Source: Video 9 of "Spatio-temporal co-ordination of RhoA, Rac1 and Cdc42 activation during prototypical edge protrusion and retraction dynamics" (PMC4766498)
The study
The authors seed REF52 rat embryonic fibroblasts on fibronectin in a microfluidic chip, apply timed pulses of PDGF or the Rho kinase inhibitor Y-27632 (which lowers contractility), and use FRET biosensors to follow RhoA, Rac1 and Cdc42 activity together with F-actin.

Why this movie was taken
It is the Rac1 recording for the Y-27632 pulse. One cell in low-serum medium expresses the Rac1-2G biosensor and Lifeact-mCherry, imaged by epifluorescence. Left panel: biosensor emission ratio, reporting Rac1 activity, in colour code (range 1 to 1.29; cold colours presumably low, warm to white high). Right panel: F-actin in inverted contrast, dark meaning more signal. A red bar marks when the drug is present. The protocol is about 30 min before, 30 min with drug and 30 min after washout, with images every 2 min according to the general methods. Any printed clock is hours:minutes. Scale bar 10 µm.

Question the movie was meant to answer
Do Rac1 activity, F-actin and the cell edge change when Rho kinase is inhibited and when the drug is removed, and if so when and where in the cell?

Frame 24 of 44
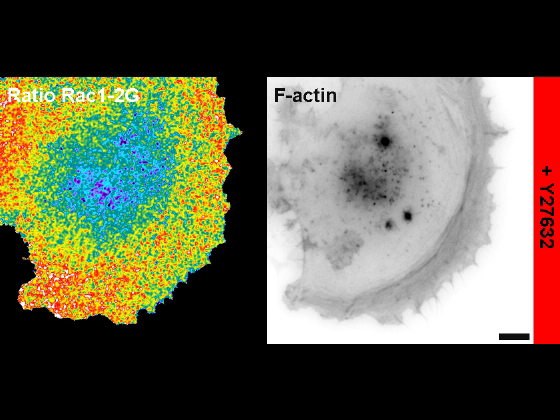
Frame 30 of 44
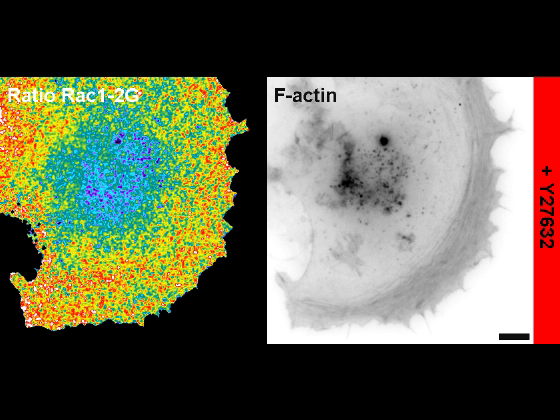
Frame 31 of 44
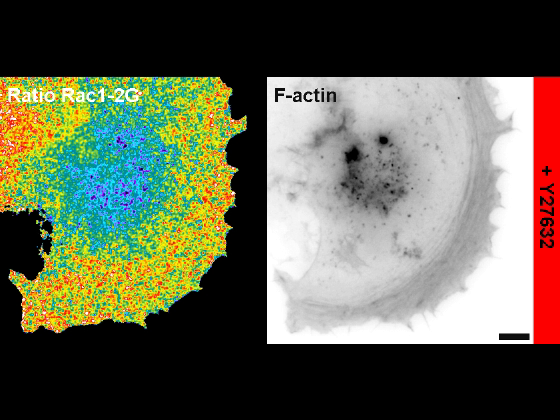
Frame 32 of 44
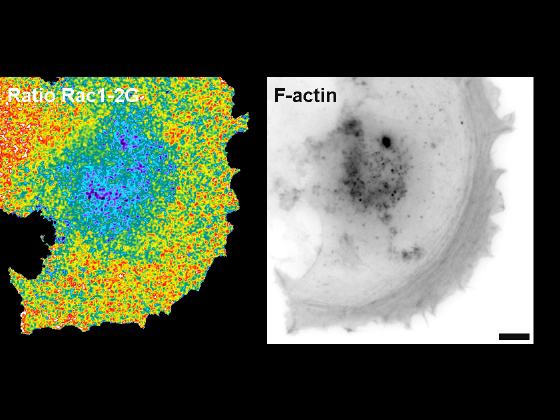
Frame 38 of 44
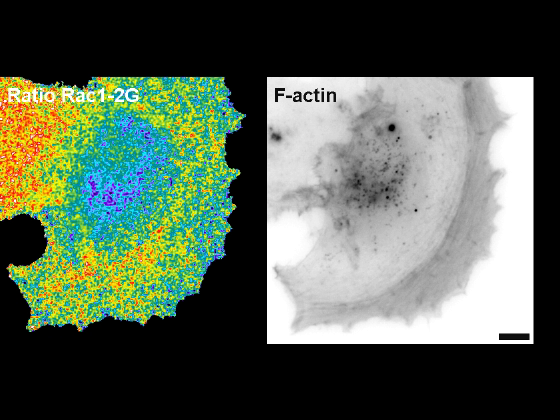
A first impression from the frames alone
The notch opens like a dewetting hole in a thinned cell sheet under ROCK inhibition, then closes after washout. Seen: the notch widens under drug into a smooth, nearly round concavity while the lower tip is still advancing. Its rim is crossed by small gaps in frames 30-31 and again in frame 36, and tiny isolated signal islands lie inside it in several frames. It is largest around frames 31-36 and shrinks while contractility is returning elsewhere. Established knowledge: in endothelial cells, loss of RhoA/ROCK contractility can thin the cell until large transcellular openings form by a dewetting-like process and later reseal. Inference: part of this notch may arise by satellite holes opening and merging with the rim, and not by ordinary edge retraction. Closure during recovering tension would need a purse string or protrusion. The far side lies outside the field, so an open concave edge or a gap between two cells remains possible.

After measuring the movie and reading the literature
An edge bay widens, then closes
In one fibroblast a bay at the cell's side deepens while a drug lowers contractility and shrinks after washout, but an indentation was there before the drug and the few pockets beside its rim cannot be told from gaps in a ragged edge or between two cells, so opening by dewetting is not supported.

The tests that would decide this, a membrane marker, a wider field, faster frames and an untreated cell with a similar bay, could not be run. What follows rests on one notch in one cell.

At the lower left lies an indentation between an advancing lobe and a dim flank. The first reader saw it widen under the Rho kinase inhibitor and shrink after washout. That holds: the rim reached no deeper than column 25 in the frames measured before drug, 56 at frames 32-33 and 26 at frame 44, while the lower tip moved outward. The area of low F-actin also rises and falls, so this is not only a ratio display effect. The area curve is less reliable, because its window jumps at frame 24 and misses early indentations.

It is not a hole that opened in the cell. The indentation is visible before drug at frames 1, 5, 7 and 13-15. Nor is all of the black area bare: stretched F-actin shows strands and pale lobes inside it, though much of the faint signal could be haze. Near-bare area peaks at frame 37, about 10 min after the drug bar ends, which a washout lag could explain.

The rim gaps are of two kinds. At frame 30 they carry as much actin as their neighbours, so they are mask drop-out. At frames 31-36 there are truly low-actin pockets, up to 329 px, with a floor compatible with bare substrate. These are the only evidence for satellite holes. Against their being special, low-actin pockets also occur elsewhere in the dim left region, some before drug. Retraction fibres, parting sheets or real holes would all look like this at 2 min intervals.

A two-cell reading is attractive but its one test failed to support it: actin and ratio boundaries do not correlate. The rim is closely circular at frame 26 and frames 39-44, not throughout. A thin dark line at the rim is visible by eye around frames 28-41, but radial profiles show no clear peak at frames 40-44, so a purse string is neither shown nor excluded.

Two of four other Y-27632 movies show smooth concave edges between horns, and 0 of 5 opened movies show pockets, by eye only. Fig. 5D shows this bay but analyses the opposite edge. The nearest opened paper, PMC5490010, describes enclosed endothelial tunnels. Edge recession, in one cell or between two, is most likely at 75%; dewetting about 8%.

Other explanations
1. Gap between two cells or unpeeling sheets, about 45% (included in the 75%). For: dim side 31-45, bright side 57-100, patches along the boundary. Against: actin-step and ratio-step positions uncorrelated (noisy finder), ratio changes gradually; caption and paper call it one cell. Left side is out of field.
2. Dewetting-like transcellular openings joining the rim, about 8%. For: enclosed pockets, frames 31-36. Against: the bay did not begin as a hole; the near-bare area is still growing at frame 37, about 10 min after the drug bar ends at frame 31 (a washout lag could explain this); pockets at one place only. Nucleation inside continuous membrane was not tested.
3. Ruffles, out-of-focus material or sliding sheets making the strands and lobes, about 12%. For: dynamic dark patches on this side before and during drug; widefield haze. Against: lobe floor near background.
4. Mask clipping, drift or focus alone, about 5%. For: frame 30 drop-out and part of the black area. Against: F-actin <=12 and <=6 also rises and falls, and the horn stays at y=263-276 in frames 32-44 while the rim moves.

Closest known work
PMC5490010 (opened by passages): endothelial transcellular tunnels when RhoA is inhibited, up to about 10 um radius, an actomyosin cable limiting them, closure by lamellipodia-like extensions. Same: reduced Rho-pathway state, concave rim, reversal. Differs: enclosed holes in endothelium; here an open, pre-existing bay in a fibroblast.
PMC10482382 (opened by passages): actin cables at concave fronts of epithelial colonies. Same: concave edge. Differs: cell type, no ROCK pulse.
PMC10959525 (seen in search only, a check, not opened): caveolin-1 limits tunnel size in endothelium.
What is left as new: only that 1 fibroblast bay widens late in a Y-27632 pulse and closes after washout, with transient pockets of unknown nature.

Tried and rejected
My first version called the black area mostly clipping and novelty an artefact: withdrawn, because much of the veil signal lies at 6-12, where haze is possible, and the bay itself is real. F-actin thresholds 20 and 28: dropped, they count the dim flank. Two-cell test from actin and ratio step positions: no correlation, noisy. Pocket control: no hits in the bright body, but its signal is far above threshold, so partial thinning would be missed. Other hits at <14 occur in the dim left and upper-left region, before drug too (168 and 212 px at frame 10, 104 px at frame 16) and later (281 px at frame 36, 550 px at frame 42), so low-actin pockets are neither unique to the notch nor to the drug; the dim flank itself can fall below 14. Circle fit: poor at several large-notch frames. Panel offset: 267 px from layout, 268-272 by correlation, so gap readings carry a few px of uncertainty. Searches 26, 29, 31, 32 and 38 gave no ROCK-inhibited fibroblast holes; this is not proof of absence.

